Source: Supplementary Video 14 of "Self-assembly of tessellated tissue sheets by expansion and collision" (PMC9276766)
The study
The authors grow separate flat sheets of cultured epithelial cells in silicone stencils on collagen-coated plastic, remove the stencils, and film how neighbouring sheets interact, varying shape, cell density and cell type.

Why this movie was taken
It belongs to the part on pairs of different cell types. Two rectangular monolayers, prepared at the same size and cell density, lie side by side with a gap between them: MCF10A (benign human breast epithelial line) on the left, shown green, and MDA-MB-231 (metastatic human breast cancer line) on the right, shown magenta. The colours are membrane dyes added before seeding, overlaid on phase contrast (grey). The dye dilutes as cells divide and spread, so dim or grey cells can still belong to a labelled sheet. One panel, 4× objective, no drug treatment. The printed clock runs from 0 to 2880 min (48 h), about 20 min per frame. Scale bar 1000 µm.

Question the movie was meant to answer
How do the two sheets, their edges and their individual cells behave over time, and how do the two cell types interact, if at all?

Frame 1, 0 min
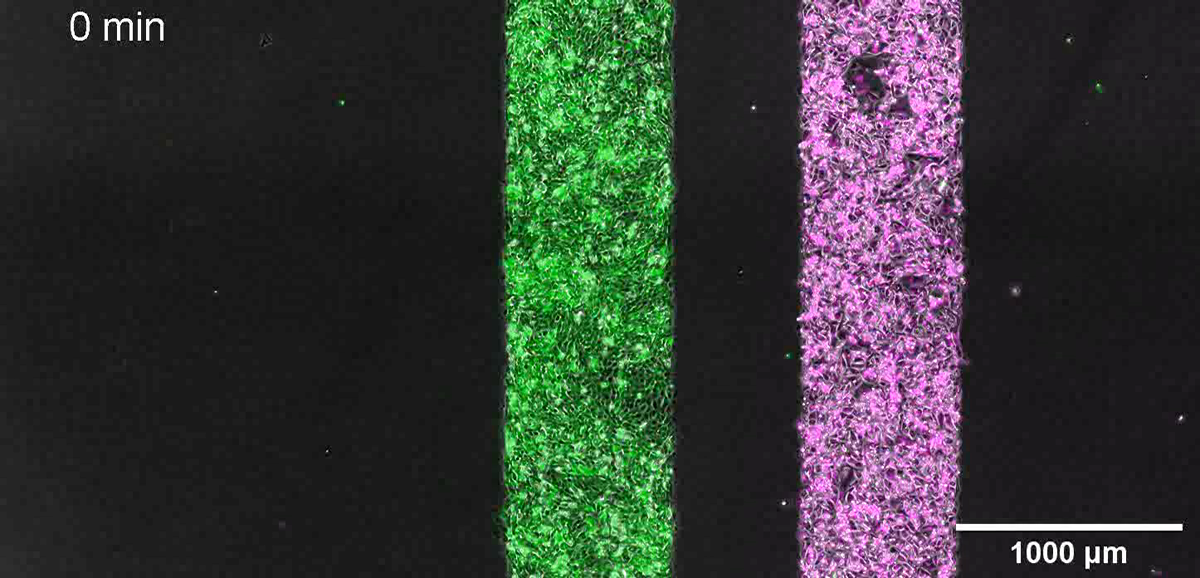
Two breast epithelial lines that differ mainly in how firmly their cells hold together have just been given free edges. MCF10A cells normally join through E-cadherin junctions linked to actin, so when an edge is freed, front cells extend lamellipodia and pull followers along, and the sheet advances as a coherent body. MDA-MB-231 cells are known from other work to lack E-cadherin and to be mesenchymal [PMC6875428], so each tends to crawl more on its own. The experiment asks how each population spreads over collagen, and whether on meeting they stop, mix, or one displaces the other.

At this moment neither has visibly migrated: both strips, roughly 700–750 µm wide, keep the straight borders set by the stencil, and the roughly 550 µm gap between them holds only a few specks. The MCF10A cells form a packed, continuous layer, as expected of cohesive cells. The MDA-MB-231 cells are crowded too, but look spindly and disordered, with several small bare patches, including a larger one inside the gap-facing half of the sheet. Those holes fit weak cohesion, though uneven seeding or damage when the stencil was lifted could also explain them. The membrane dyes mark lineage, not activity, and their patchiness probably reflects uneven uptake.

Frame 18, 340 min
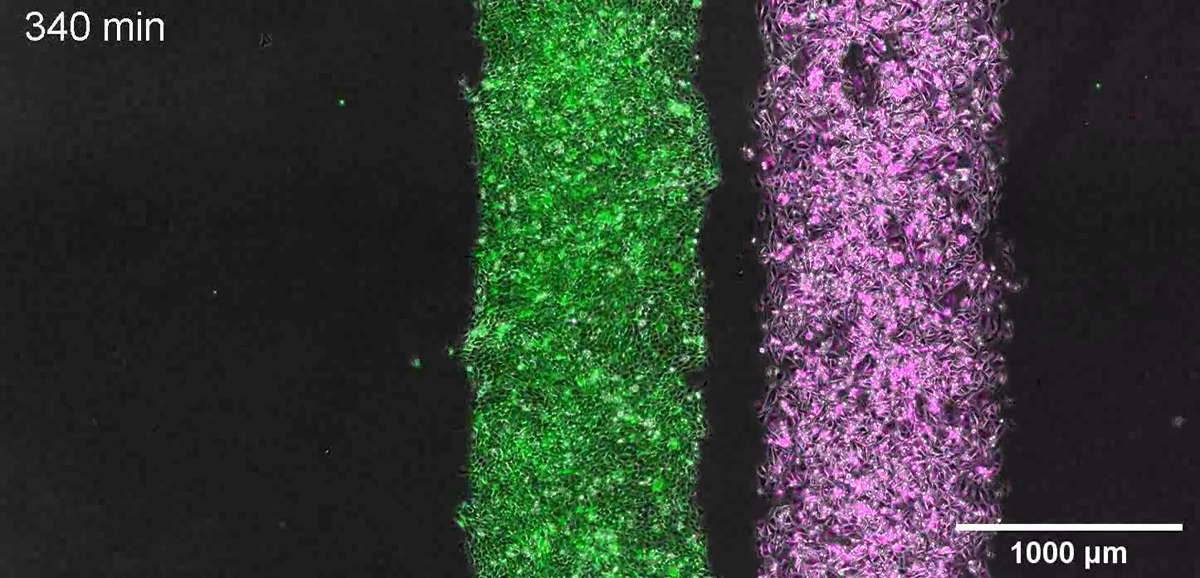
Both populations are now invading the free collagen, each in its own style. The MCF10A strip has widened from about 750 to 1000 µm with its cells still packed edge to edge. Its edges crept at under 20 µm/h in the first two hours, then sped up to about 30, perhaps because front cells needed time to polarise and pull followers along. Its border has become scalloped, and one broad bulge into the gap, visible by 160 min, keeps growing, which fits a local group of leader cells.

The MDA-MB-231 cells spread sooner and reach about 1050 µm. Their margin is ragged, with loosely spaced spindly cells and a few nearly detached, supporting weak cohesion. The larger hole changes shape but stays open.

Such rapid widening probably owes more to migration and cell flattening than to division. Both strips advance similarly on their two sides, so nothing suggests they sense each other across the gap, now roughly 250 µm and narrower at the bulge.

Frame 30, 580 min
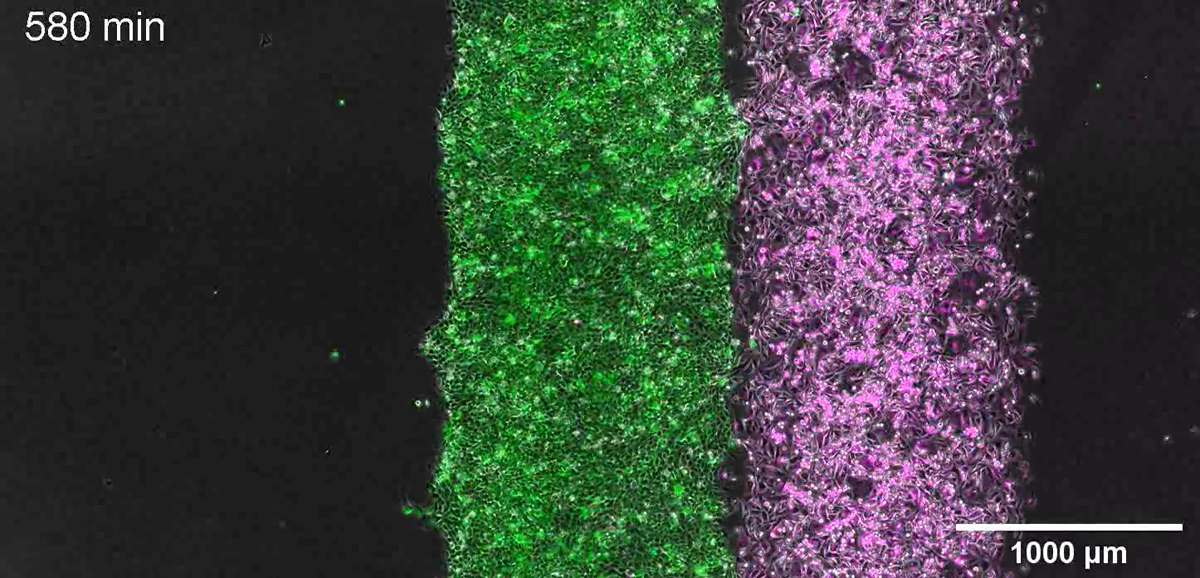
The two sheets have now collided, and so far nearly every cell keeps to its own side. The MCF10A bulge, the part of the front already furthest ahead, touched MDA-MB-231 cells first, at about 420–460 min. Contact then spread along the border as the lagging stretches caught up, leaving only narrow slits of bare collagen. The boundary is sharp, with one exception: an MCF10A cell at the tip of a small projection has come loose and sits among the nearest MDA-MB-231 cells. Mismatched adhesion could explain the segregation, since E-cadherin binds best to its own kind, but two crowded populations may simply not have had time to mix or displace one another.

The outer margins, still facing free collagen, keep advancing at roughly 25–35 µm/h, and both strips are now about 1250–1300 µm wide. MCF10A cells spread without tearing, even where small fingers lead the outer edge. The MDA-MB-231 sheet instead keeps its older hole and opens several new ones, particularly toward its outer side. This strengthens the case for weak cohesion: its cells probably part as they disperse instead of pulling neighbours along.

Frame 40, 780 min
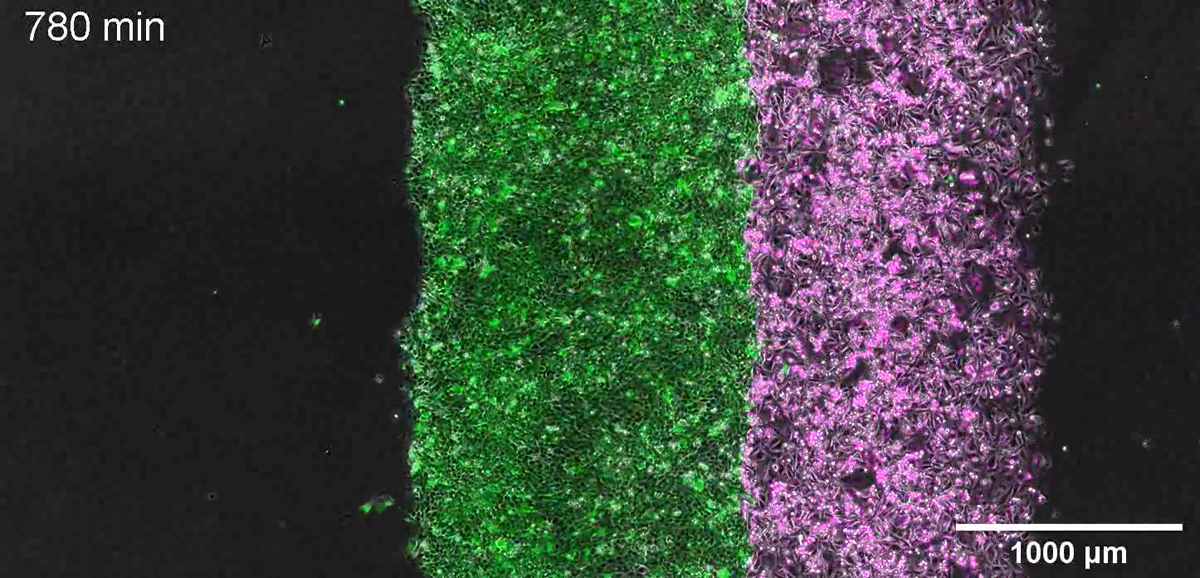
The MCF10A sheet is starting to gain ground against its neighbour. The last slits have closed, and the shared border, now nearly straight, has shifted roughly 50–70 µm into the MDA-MB-231 side, partly by filling leftover gaps. The MDA-MB-231 cells beside it are beginning to pack: in places brightly labelled, crowded cells reach the border, while other stretches remain spindly with small gaps. The border stays sharp almost everywhere, so this looks like collective displacement rather than mixing. Only the stray MCF10A cell has moved on, to about 100–150 µm beyond it. A likely cause of the displacement is that joined MCF10A cells push together while weakly attached MDA-MB-231 cells yield singly, though unequal crowding could also contribute.

The outer fronts have diverged too: MCF10A advances about 40 µm/h, MDA-MB-231 only about 20. The MCF10A strip has therefore widened to about 1500 µm, while MDA-MB-231 stays near 1300 µm and keeps its holes. MCF10A label is dimmer mid-sheet, consistent with spreading or division. A small outer finger has broken away as a few detached cells, so MCF10A cohesion is strong but not absolute.

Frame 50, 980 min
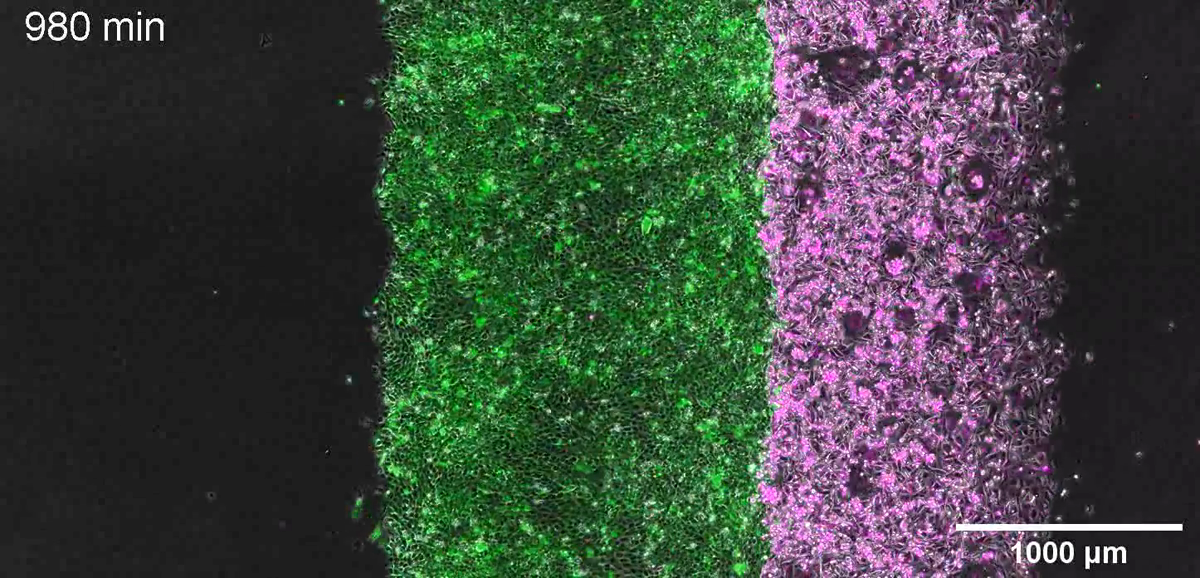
The MCF10A sheet keeps displacing its neighbour, apparently by compressing the nearest MDA-MB-231 cells rather than shifting that whole sheet. The shared border advances steadily by about 75–80 µm, roughly 23 µm/h, and stays sharp; it has caught up with the stray MCF10A cell, which probably rejoins its own sheet. Yet the large old hole in the MDA-MB-231 sheet barely moves and even widens, so the band of cells between it and the border is squeezed to about half its width and looks brighter and denser. Poorly joined cells probably transmit force over only a short distance. The far MDA-MB-231 margin also moves outward, at about 20 µm/h, keeping that strip near 1300 µm wide; its cells are probably crawling independently, though some transmitted push cannot be excluded.

MCF10A cells spread in opposite directions: the outer front gains about 135–145 µm, while cells in the border-side half move some 50–80 µm toward the neighbour. The sheet reaches 1700 µm without tearing, and its front has almost caught up with the detached finger cells.

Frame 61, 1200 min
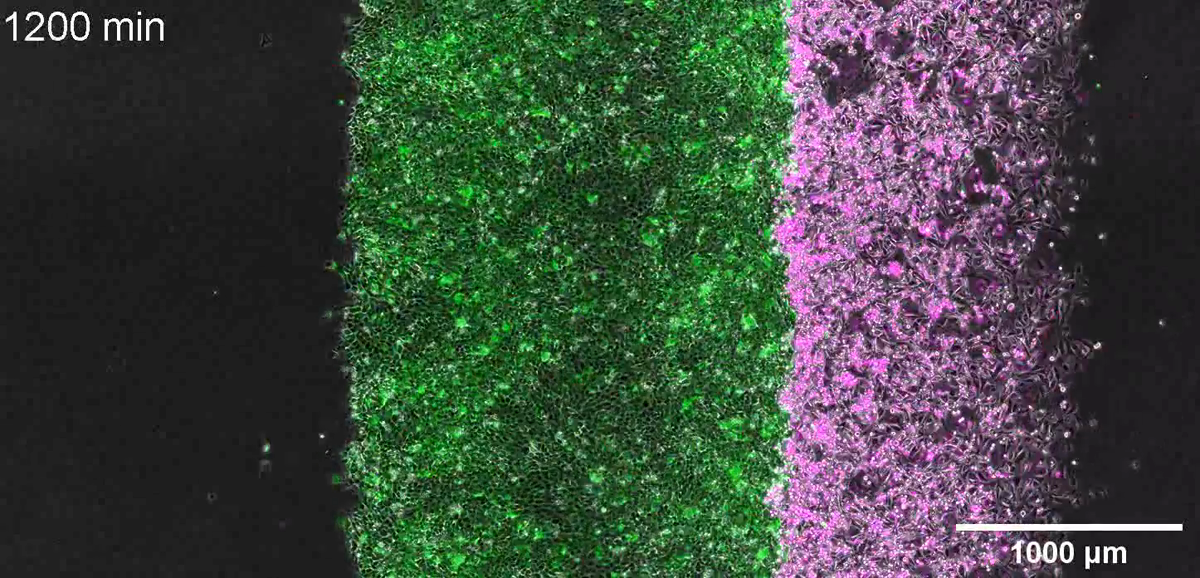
The compressed zone of the MDA-MB-231 sheet is now reaching deeper, giving it a density gradient. MCF10A cells drive the shared border another 80 µm forward, still at about 22 µm/h and still sharp. The border-side MDA-MB-231 cells form a bright, tightly packed band in which several small holes have shrunk or closed. The large old hole now narrows as its border-side edge shifts away from MCF10A, so the squeeze probably passes cell to cell by crowding rather than through junctions, though local division could add to it. Farther out, the cells stay sparse and spindly, and their margin gains only about 65–80 µm.

MCF10A cells keep advancing as a connected, stretching sheet, now about 1950 µm wide: the outer front gains about 150 µm, while a bright group roughly 475 µm behind it follows by about 100 µm. Most detached finger cells appear overtaken, but one small cell or pair seems to have crawled ahead, unless it is drifting debris.

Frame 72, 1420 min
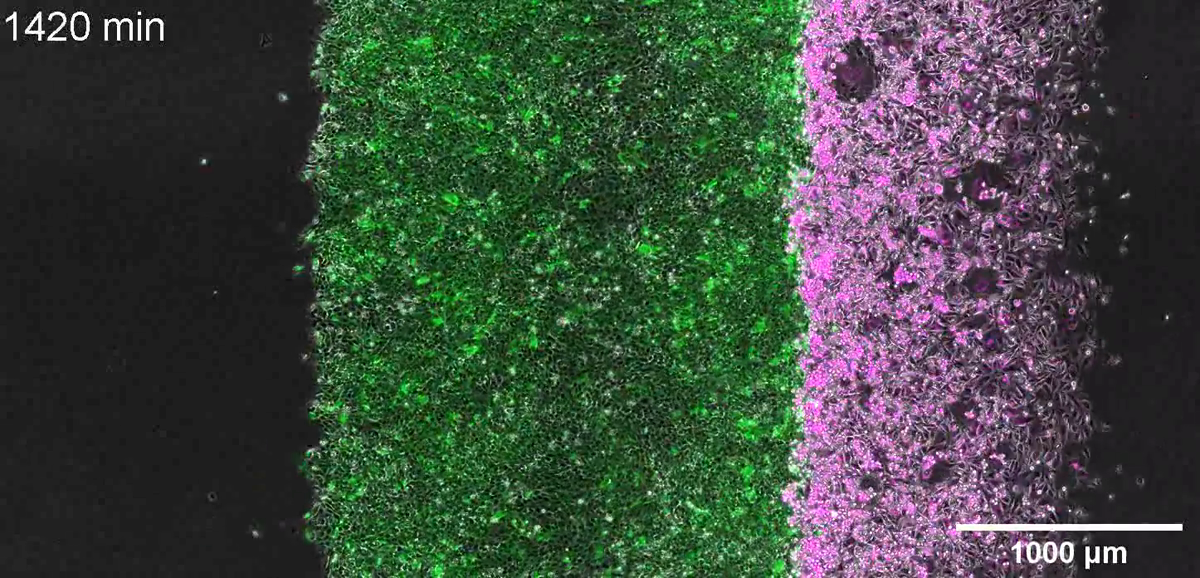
The MCF10A sheet is still displacing its neighbour, but the cells behind its contact front are losing their forward drive. The shared border gains about 65 µm, near 18 µm/h against 22 before, and stays sharp; this dip is small. The larger change lies inside the sheet: MCF10A cells around 500 µm behind the border, which had been following it at about 15 µm/h, now move at only about 5. Their label is brightest next to the border, consistent with crowding there. Probably the collision is being felt progressively deeper as followers run up against cells that can no longer advance freely.

The MDA-MB-231 band remains bright and dense, while cells beyond it stay spindly and their margin sheds single cells. Several holes there round up and now contain labelled material, perhaps flattened cells or trapped debris.

MCF10A cells at the free edge keep pace at about 42 µm/h, widening the sheet to roughly 2150 µm. Motion falls off inward: the front gains about 155 µm, a group 500 µm behind about 90, and one near 900 µm about 40–60. The still-continuous sheet is therefore stretching, probably with division helping to fill it.

The small body ahead of the front separates into two that travel apart, one back toward the sheet, favouring crawling cells over debris.

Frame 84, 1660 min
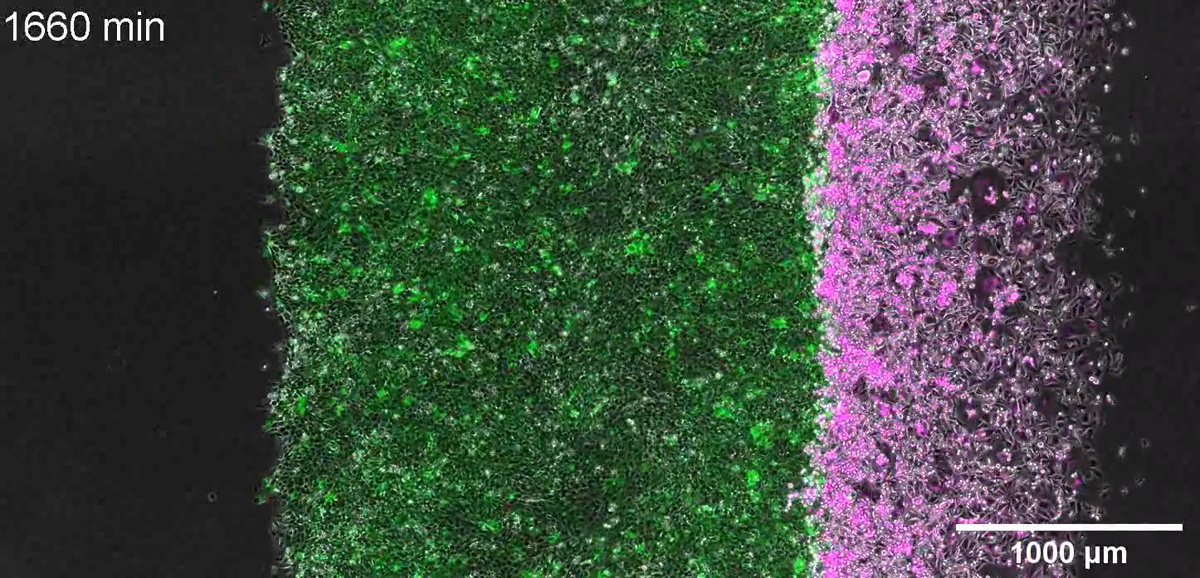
The MCF10A sheet still drives the shared border forward, yet part of its own interior now turns back. The border moves about 90 µm at a steady 22 µm/h. MCF10A cells next to it keep advancing, but many of those roughly 550–1000 µm behind it, which earlier followed or stood still, drift toward the free edge at up to about 8 µm/h. This looks like a recoil spreading back from the collision: probably cells whose way forward is crowded are drawn toward the one front that remains free. Two MCF10A sheets filmed in the same study show a similar reversal after they meet, so it need not depend on the neighbour's type.

A refractile rim of rounded or piled-up cells thickens along parts of the border. It carries both labels, so either line may contribute. One small MDA-MB-231 cluster lags as the border passes, the first hint of local engulfment, though it could lie on top.

The MDA-MB-231 cells still yield by compaction. The large hole nearest the border stays open until about 1540 min, then cells fill it within about two hours. A hole farther out stays open and hardly moves, so crowding remains local. Their outer margin gains only about 50 µm, and the strip narrows slightly.

The MCF10A free front gains about 175 µm, making the sheet roughly 2400 µm wide and still continuous, with dye sparser and dimmer, consistent with spreading plus division.

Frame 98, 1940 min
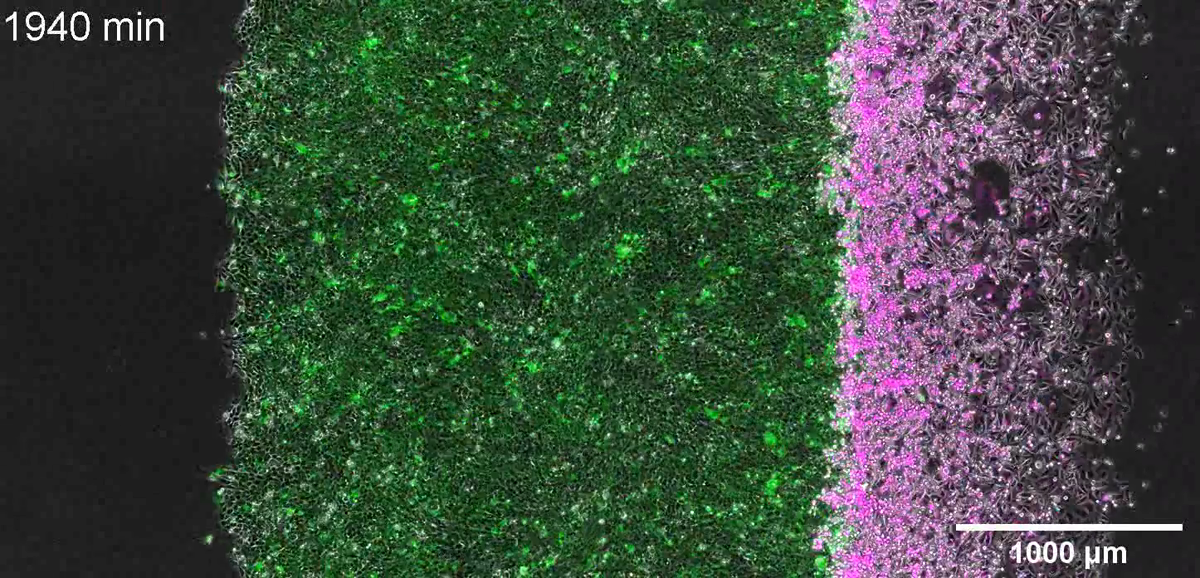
The MCF10A sheet keeps displacing its neighbour: the shared border advances about 90 µm, near 19 µm/h. Its refractile rim persists, and the MDA-MB-231 cluster that lagged at the border is now carried forward with it, so it may not have been engulfed.

The MDA-MB-231 cells now form a broader band of small, round-looking, crowded cells beside the border, grading into sparse spindly cells. The remaining large hole briefly widens until about 1800 min, then cells refill it from the border side while its far edge stays put. Crowding therefore appears to be spreading outward, probably helped by crawling and division. The outer margin gains about 100 µm, faster than before, so the displaced strip keeps its width, near 1250 µm; whether this is transmitted crowding or independent dispersal is unclear.

The MCF10A free front gains about 200 µm, making the sheet roughly 2700 µm wide. The recoil inside it continues: a bright group about 950 µm behind the contact border drifts some 45–55 µm toward the free edge, and some cells only 600 µm behind do the same. Cells nearer the border still move toward the neighbour, at up to about 18 µm/h, so the two flows part roughly 600 µm behind it.

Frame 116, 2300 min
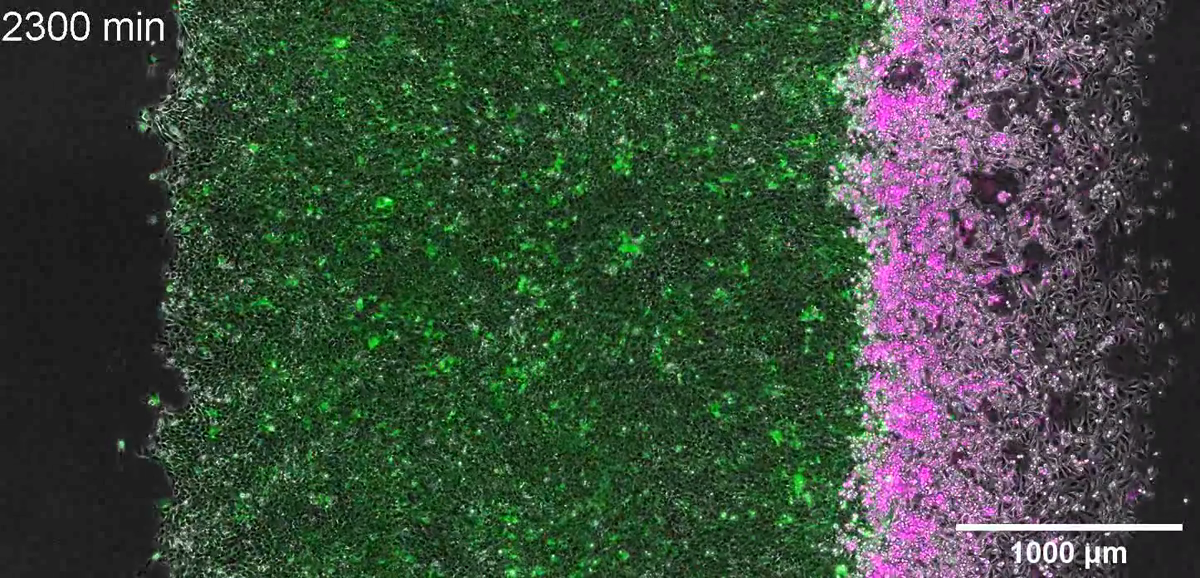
The MCF10A sheet still displaces its neighbour at a similar or slightly lower pace, but less evenly. The shared border averages about 100 µm of advance in six hours, roughly 17 µm/h, with some stretches gaining well over 100 µm and one lagging near 50, so it becomes more scalloped. The lagging stretch holds a thick clump of refractile, rounded or piled-up cells bearing both labels; whether they hold the border back or collect there because it lags is unclear. The once sharp transition between the two labels is about twice as wide as early after contact, so some cells at the interface now intermingle or overlap.

The MDA-MB-231 cells beside the border move with it: a small hole in their dense band is carried forward roughly 80 µm, and grows. The older large hole farther out hardly moves, so displacement still fades with distance. The outer margin gains about 120 µm, keeping that strip near 1250–1300 µm, probably through the cells' own crawling.

The MCF10A free front advances at roughly 48 µm/h, bringing the sheet to about 3050 µm. The recoil inside it dies away: cells between the middle and the border again move toward the neighbour, at about 5–10 µm/h, and the bright group that had drifted back now stays almost still. Opposing motions therefore balance near that group, about 1000 µm behind the border.

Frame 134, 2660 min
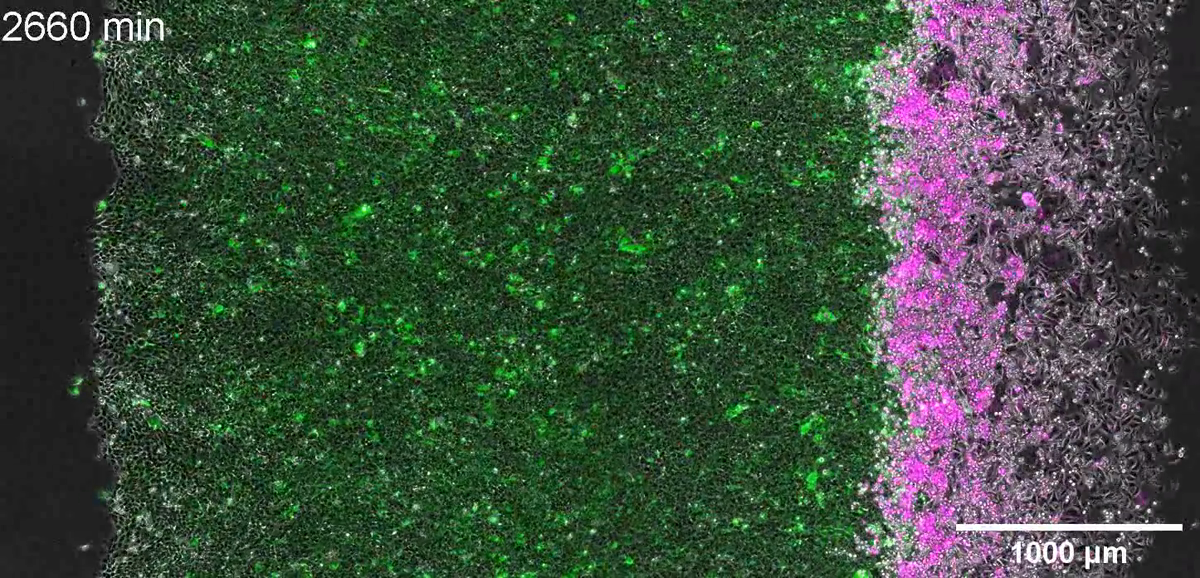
The MCF10A sheet keeps displacing its neighbour, and movement now reaches deeper into the MDA-MB-231 strip. The shared border gains about 80–130 µm, still near 15–20 µm/h. Segregation holds on the large scale, but a small MCF10A-labelled cluster lies among the MDA-MB-231 cells just past the border and is carried forward with them throughout, so local mixing or overlap persists. A small hole in the dense MDA-MB-231 band is carried forward roughly 150 µm, enlarging and then partly refilling. Farther out, the older large hole, previously almost fixed, shifts outward as its border-side edge advances. By 2660 min cells have nearly filled it around a compact labelled clump, perhaps cells or debris swept together. The strongly labelled band broadens, consistent with crowding spreading outward as cells crawl down the density gradient, though push and crawling cannot be separated here. The outer margin gains about 80–100 µm, so the strip stays near 1250 µm wide.

The MCF10A free front advances about 290 µm, at 48 µm/h, and becomes straighter as neighbours catch up with its small fingers. The sheet reaches roughly 3450 µm, still continuous. The bright group about 1100 µm behind the border again stays put while others on either side move apart, supporting a balance point there.

